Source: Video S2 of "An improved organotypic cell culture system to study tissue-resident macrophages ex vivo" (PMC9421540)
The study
The authors plate unsorted cell suspensions from adult mouse brain, liver, peritoneum or lung on a polyethylenimine coating, with organ-specific growth factors and oxygen levels, and test which macrophages can be cultured this way.

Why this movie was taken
It follows the lung culture meant to give alveolar macrophage-like cells; a companion video follows bone marrow-derived macrophages. Lungs of 8-week-old wild-type C57BL/6J mice were digested, and the unsorted cells were plated in medium without added glucose containing GM-CSF, at atmospheric oxygen, 5% CO2 and 37 °C. Two fifths of the medium was changed on day 2 of culture, then the plate went into an Incucyte S3. Single panel, label-free phase contrast (called bright-field in the caption), 10× objective, no fluorescent marker. One image every 2 h; the printed clock runs from 0 to 14 days and counts from the start of imaging, not from plating. Scale bar 400 µm; field 1.75 × 1.29 mm.

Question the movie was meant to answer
How do the contents of the culture change over two weeks, in number, shape and arrangement?

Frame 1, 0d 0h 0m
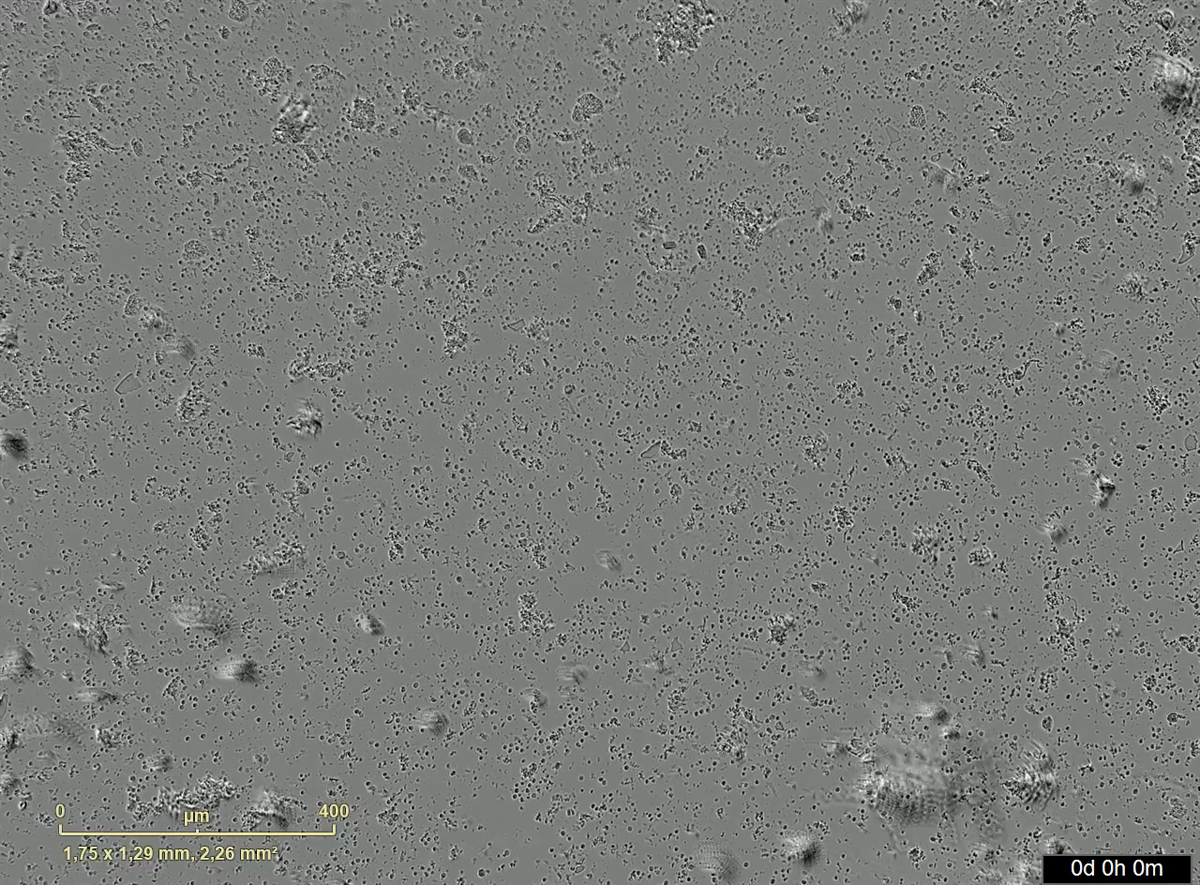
This is a whole mouse lung reduced to a mixed suspension, about two days after plating. Such a digest normally holds resident alveolar macrophages alongside epithelial cells, endothelial cells, fibroblasts, other leukocytes and red cells. In the lung, alveolar macrophages live on the airspace surface, clear surfactant and debris, and renew themselves locally, depending on GM-CSF that comes largely from type II epithelial cells. Here GM-CSF is added to the medium, the polyethylenimine coating favours attachment, and the lack of added glucose probably disfavours strongly glycolytic cells. The experiment asks whether those conditions let a rare macrophage population survive and expand from an unsorted mixture, and whether stromal cells persist with it.

At the start of imaging the culture is still mostly the residue of dissociation. Thousands of separate, compact round bodies, roughly 5–9 µm across, cover the surface; that size suits red cells, small leukocytes and shrunken dying cells, which phase contrast alone cannot tell apart. Between them lie granular aggregates tens of micrometres wide, probably clumped cells and undigested tissue, and some larger pieces sit above the focal plane, so they have not settled flat. I see no clear population of spread or elongated adherent cells, so any macrophage founders are few or still rounded and hidden among the rest.

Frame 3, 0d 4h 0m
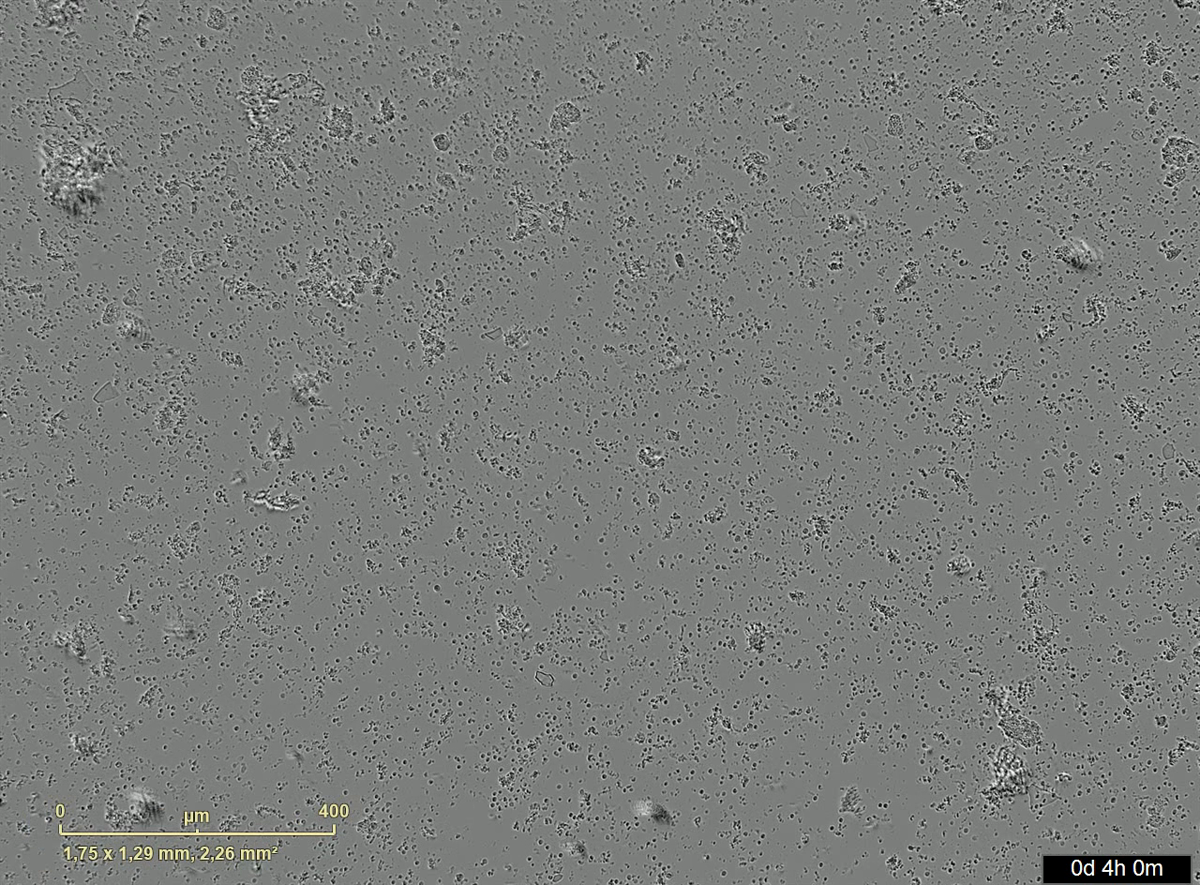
The attached part of the culture is not visibly changing yet; what moves in these four hours is mostly its loose material. Many small clumps and rounded bodies keep their positions relative to one another, apart from a small shift of the whole field, so much of this layer is already held on the surface. That need not mean the cells are alive: polyethylenimine is positively charged and binds negatively charged membranes of living and dead cells alike.

The bulky pieces above the focal plane behave differently. Many blurred ones are gone from their places, the largest persists at 2 h but is missing by 4 h, and sharper aggregates now lie near its former site. Settling, drifting and breaking apart could all contribute, probably helped by plate movement; active migration is not needed to explain it.

I see no clear spreading, division or thinning of the small round bodies, so any macrophage founders remain unidentifiable.

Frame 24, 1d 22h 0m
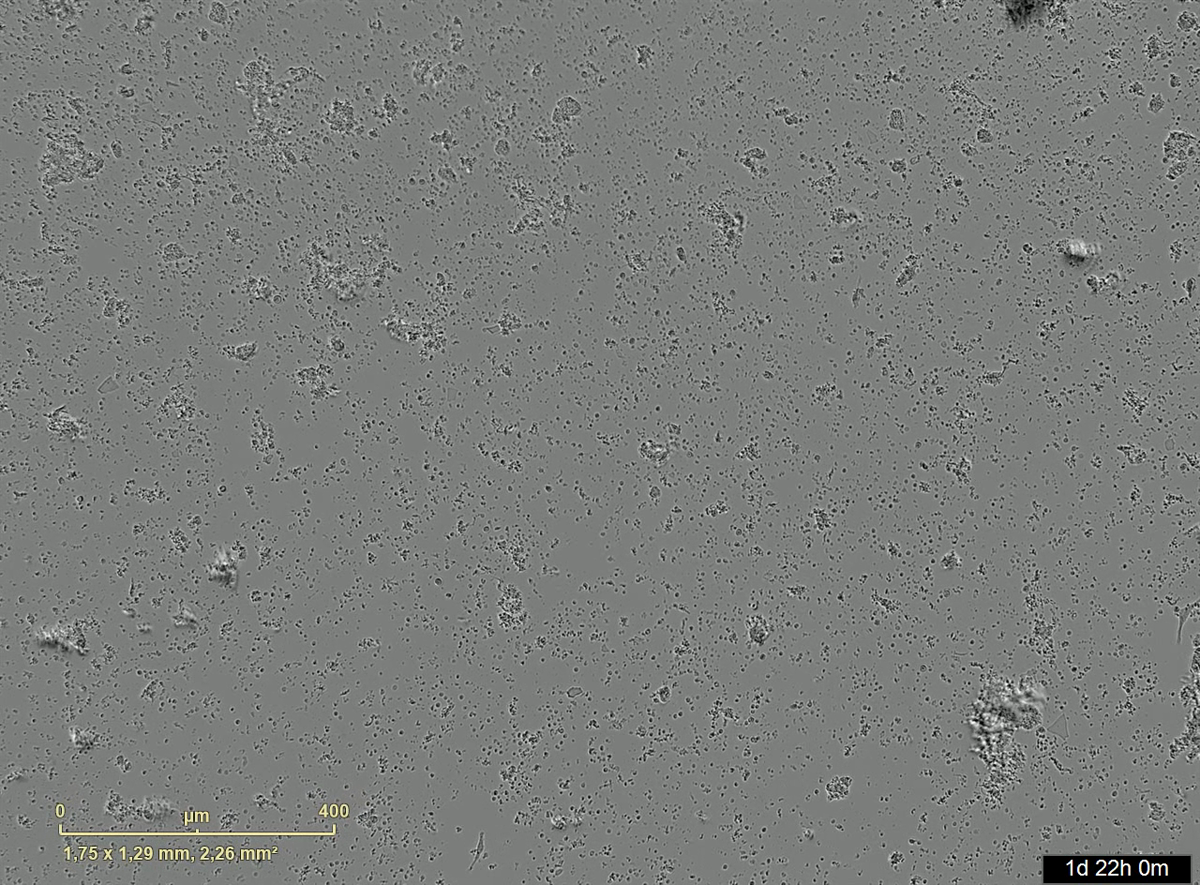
At least a few survivors are attaching, stretching and retracting well before the bulk of the culture changes. The first is a spindle beside the aggregate at the field's edge: it is elongated by 0d 18h, about 50 µm long at 1d 4h, rounds to an oval at times, changes its angle, and at 1d 22h carries a long tapering process. A second, next to a small clump at the opposite lower corner, puts out a thin strand at 1d 4h, withdraws it by 1d 6h, holds a new one from 1d 8h to 1d 18h and is compact again by 1d 22h. A third, near the lower edge and away from large clumps, is compact at 1d 4h and has become a pointed spindle about 60 µm long. Such cycles need a working cytoskeleton. They probably belong to fibroblast-like stromal cells, although elongated macrophages cannot be excluded without a marker.

Loose tissue had largely settled by 12 h, when large aggregates had arrived, so the clumps reflect deposition rather than growth. Nearly all small round bodies keep their positions, so neither proliferation nor clearance by phagocytes is evident yet. About four days after plating, any macrophage expansion is still to come.

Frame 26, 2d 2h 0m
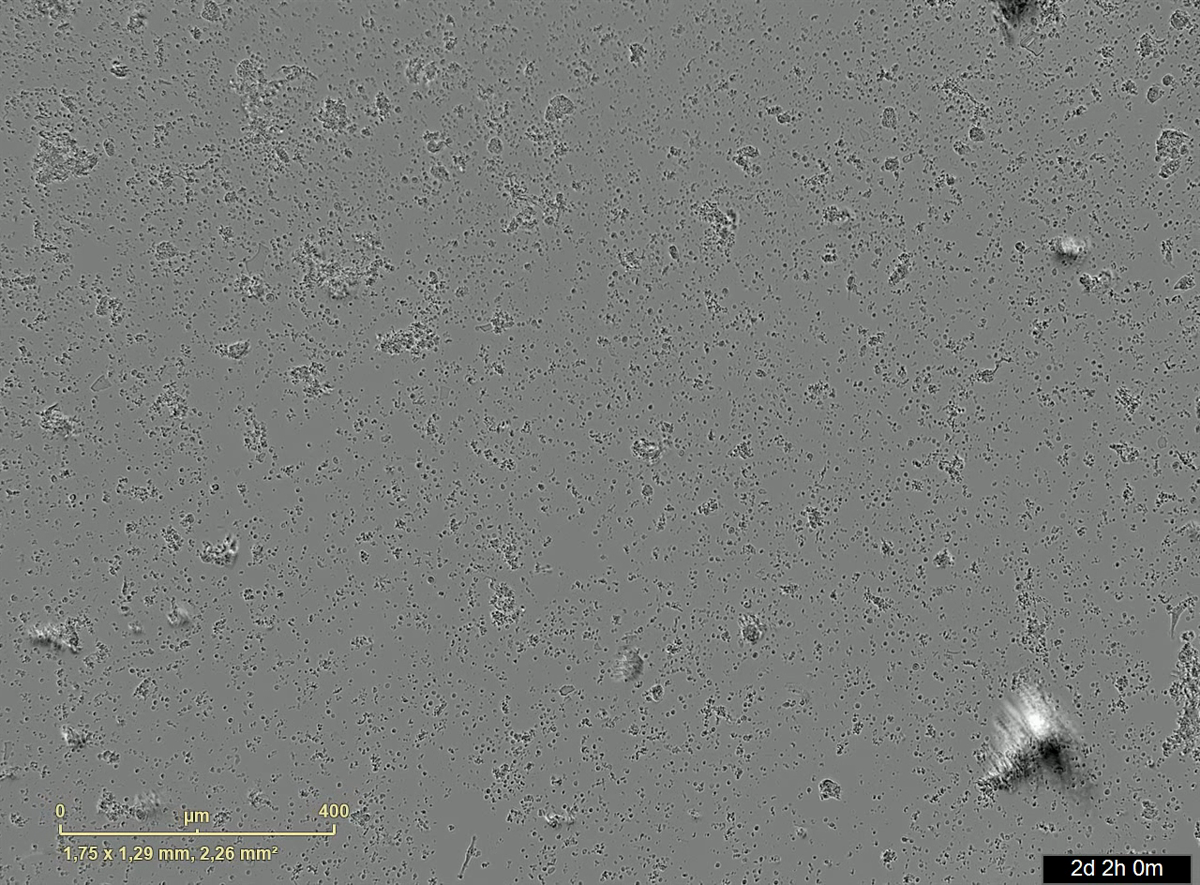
The largest settled aggregate abruptly loses its flat contact with the surface. It lies mostly flat through 2d 0h, but by 2d 2h much of it has lifted or folded out of focus, with only its lower edge still resolved. Medium flow or plate movement probably peeled it up, because in the same two hours the field shifts, a new clump arrives away from it and another clump changes shape. Contraction by living cells inside the aggregate could have helped, but the movie cannot show that. The aggregate is therefore held only weakly.

A thin, flat, straight-edged triangle beside this aggregate is no longer visible, probably because the raised tissue masks it. It has kept the same rigid outline for almost two days, so it is probably an inert flake or dead squame rather than a spread cell.

The elongated cells at the field's edge and near the lower edge remain spread, which fits real adhesion. The small round bodies show no clear loss, and I see no division or macrophage expansion.

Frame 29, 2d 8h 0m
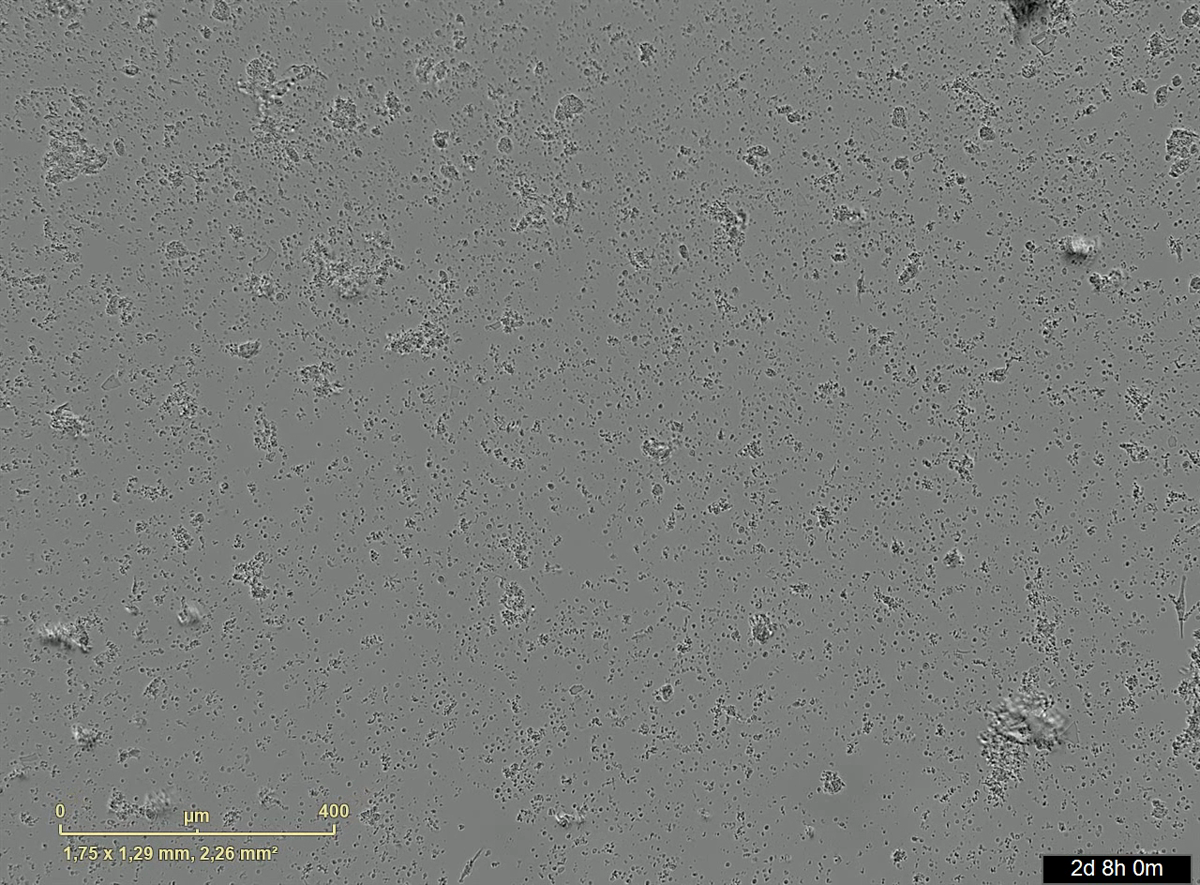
The spread cell at the field's edge is now the clearest sign of life. It goes from a body with a tapering process to a slender spindle by 2d 4h, then by 2d 6h to a shape about 100 µm long with short side branches, which persists at 2d 8h. Its body also shifts by a few tens of micrometres relative to neighbouring clumps. Rebuilding protrusions within two hours requires an active actin cytoskeleton and turnover of adhesions. Its size and form still suggest a stromal cell, without excluding a macrophage.

The large aggregate behaves like a loosely anchored flap: it folds one way, flips over at 2d 4h, returns at 2d 6h and lies flatter at 2d 8h. Such reversals point to medium or plate movement rather than contraction. The rigid triangular flake beside it shows again at 2d 4h and faintly at 2d 8h with the same straight edges; unlike the spread cell, it never remodels, which supports inert debris.

One loose clump disappears by 2d 4h, while the small round bodies show no clear thinning; I see no macrophage expansion yet.

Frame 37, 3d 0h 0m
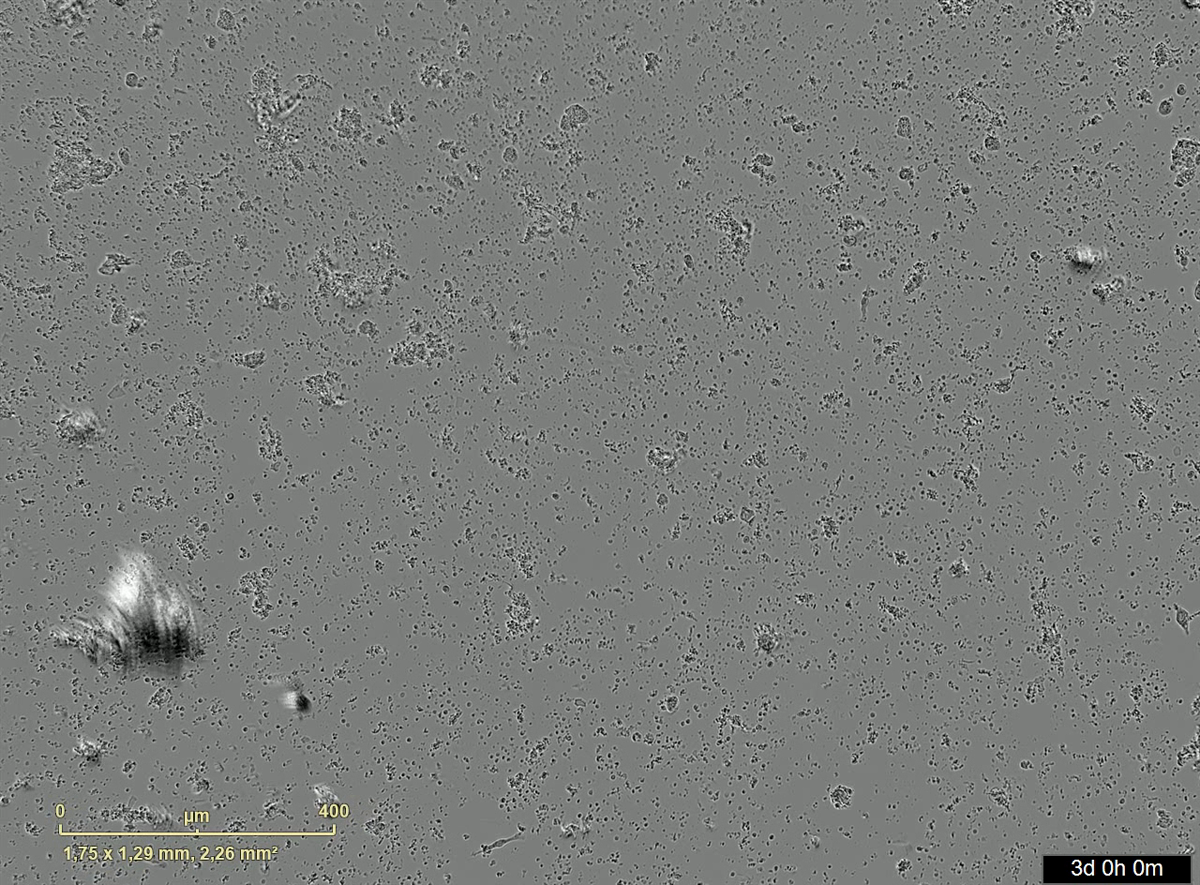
A few adherent cells keep remodelling while the bulk of the culture stays inert. The spindle at the field's edge pulls in its long processes and is far more compact by 3d 0h. The slender cell near the opposite edge has turned, branched at one end and shifted by a few tens of micrometres. Beside a settled clump, another cell puts out a process of about 60–80 µm at 2d 18h and 2d 22h, no longer visible at 3d 0h. Such hours-scale extension and retraction fits probing for grip by motile fibroblast-like cells or macrophages; shape cannot decide between them.

The flap-like aggregate lifts and flattens repeatedly, then leaves its site between 2d 22h and 3d 0h. In the same step a bulky raised piece lands across the culture, another leaves and the whole field shifts, so fluid or plate disturbance is likely. Whether the arrival is the same tissue is unclear.

Most small round bodies remain in place; I see no division or macrophage expansion.

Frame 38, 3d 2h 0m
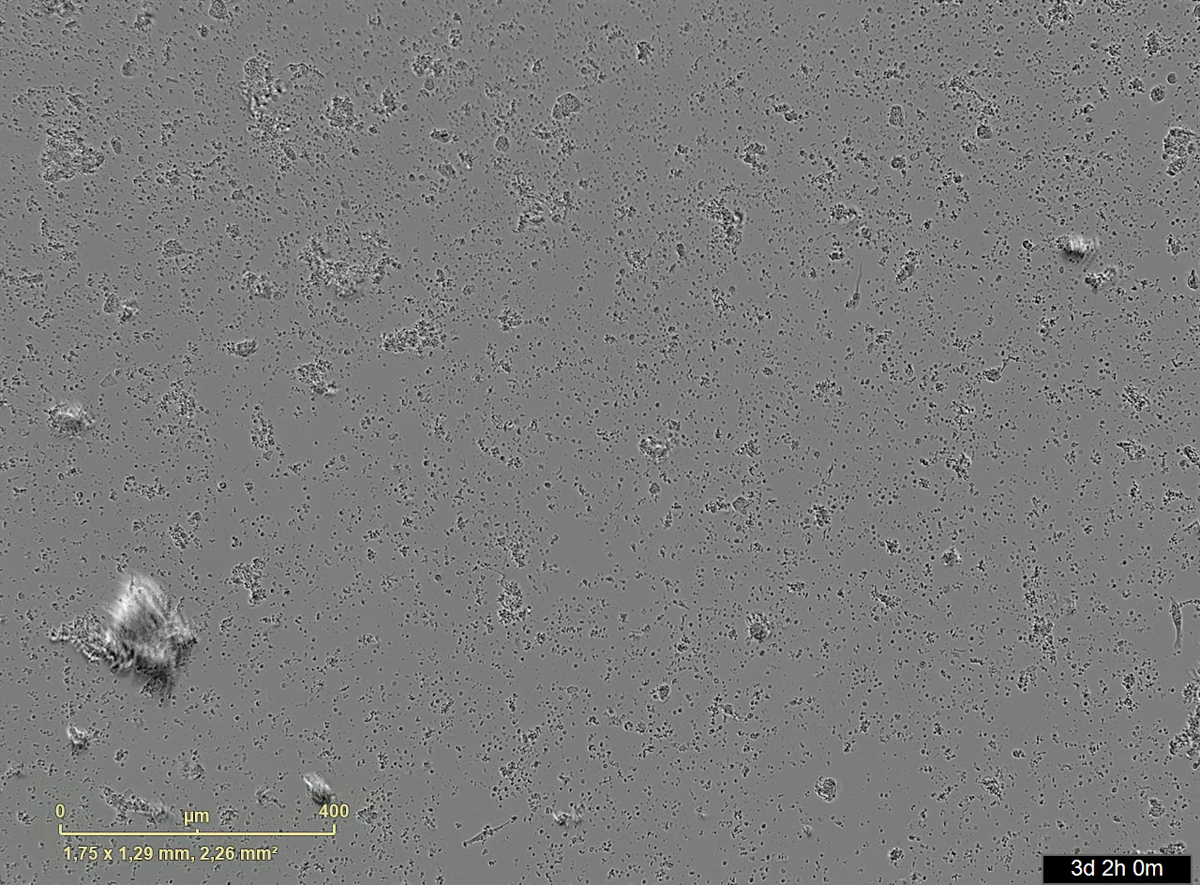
The few living spread cells hold or extend their reach again while the deposited material around them stays largely passive. The stromal-like cell at the field's edge, compact at 3d 0h, has re-formed a spindle about 75–80 µm long, so its earlier retraction was a pause in shape rather than death or detachment. A small isolated cell, short and tapered before, now puts out a thread that brings it to about 60 µm. The slender cell near the lower edge was already stretched to about 90 µm at 3d 0h and keeps that span, with its thin, fork-tipped process still gripping the same spot. Such reach probably reflects actin-driven protrusion and new adhesions in search of grip. It fits fibroblasts or elongated macrophages.

The newly arrived tissue piece changes shape and more of its margin comes into focus, probably as it settles partly over a clump that was already on the surface there. A small floating fragment beside it is gone, which drift would explain.

The small round bodies show no clear thinning, and I see no division or macrophage expansion.

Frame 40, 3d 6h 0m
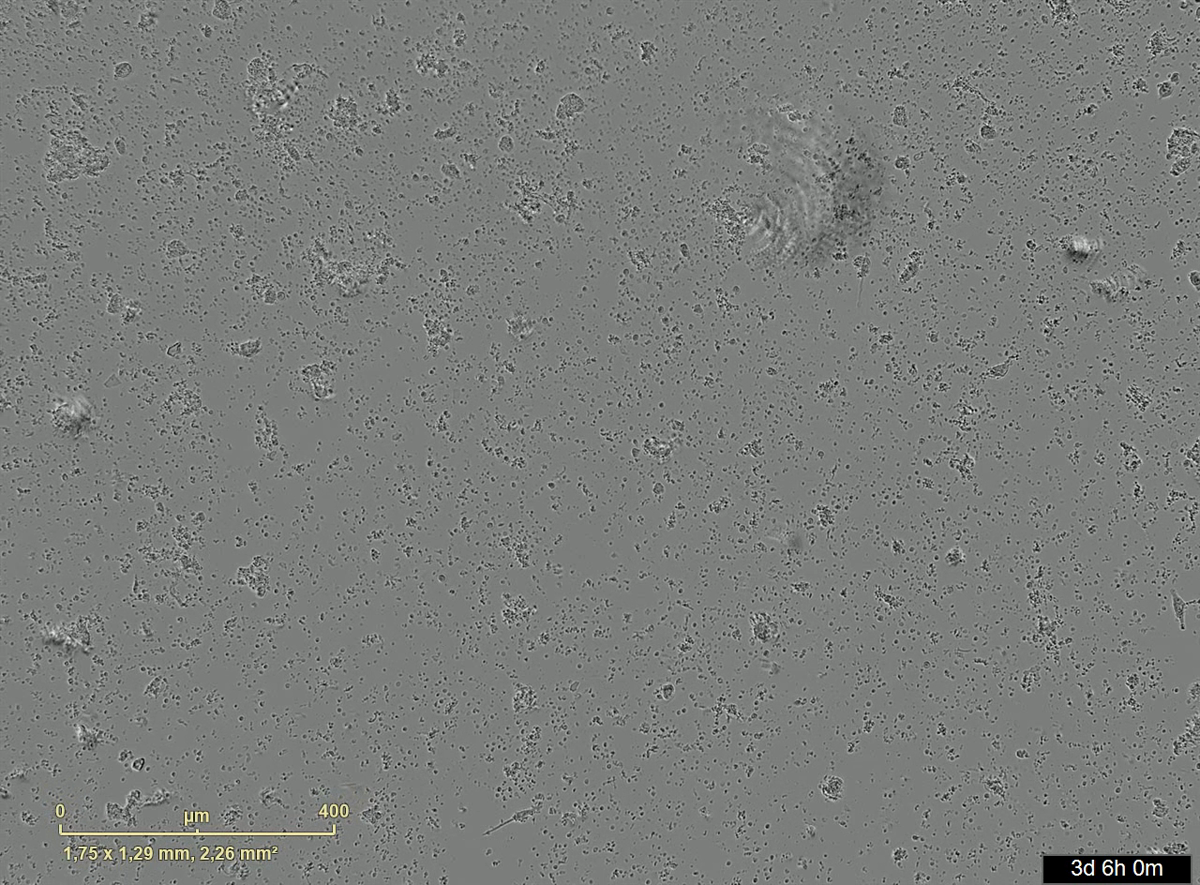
Two of the few living cells are now migrating, not just probing: each cell body moves toward where its thin process pointed. In the slender cell near the lower edge, the thicker body already lies by the former fork at 3d 4h, with a long straight tail behind it, and by 3d 6h it has gone further, roughly 50 µm in all. The smaller tapered cell likewise ends up about 45 µm along its thread by 3d 6h, and the thread now points the other way, so the thread was probably leading. Extending a process, gripping and then pulling the body forward fits actomyosin-driven movement of fibroblast-like cells or macrophages. The spindle at the field's edge shortens but keeps a side branch.

The large tissue piece has left by 3d 4h. The clump it covered is back in view with much the same outline as before it landed, so the piece rested there without binding firmly. Loose clumps change place across the whole culture in the same two hours, which points to moving medium. A blurred, raised mass appears elsewhere by 3d 6h; whether it is the same piece is unclear. Most small round bodies remain, and I see no division or macrophage expansion.

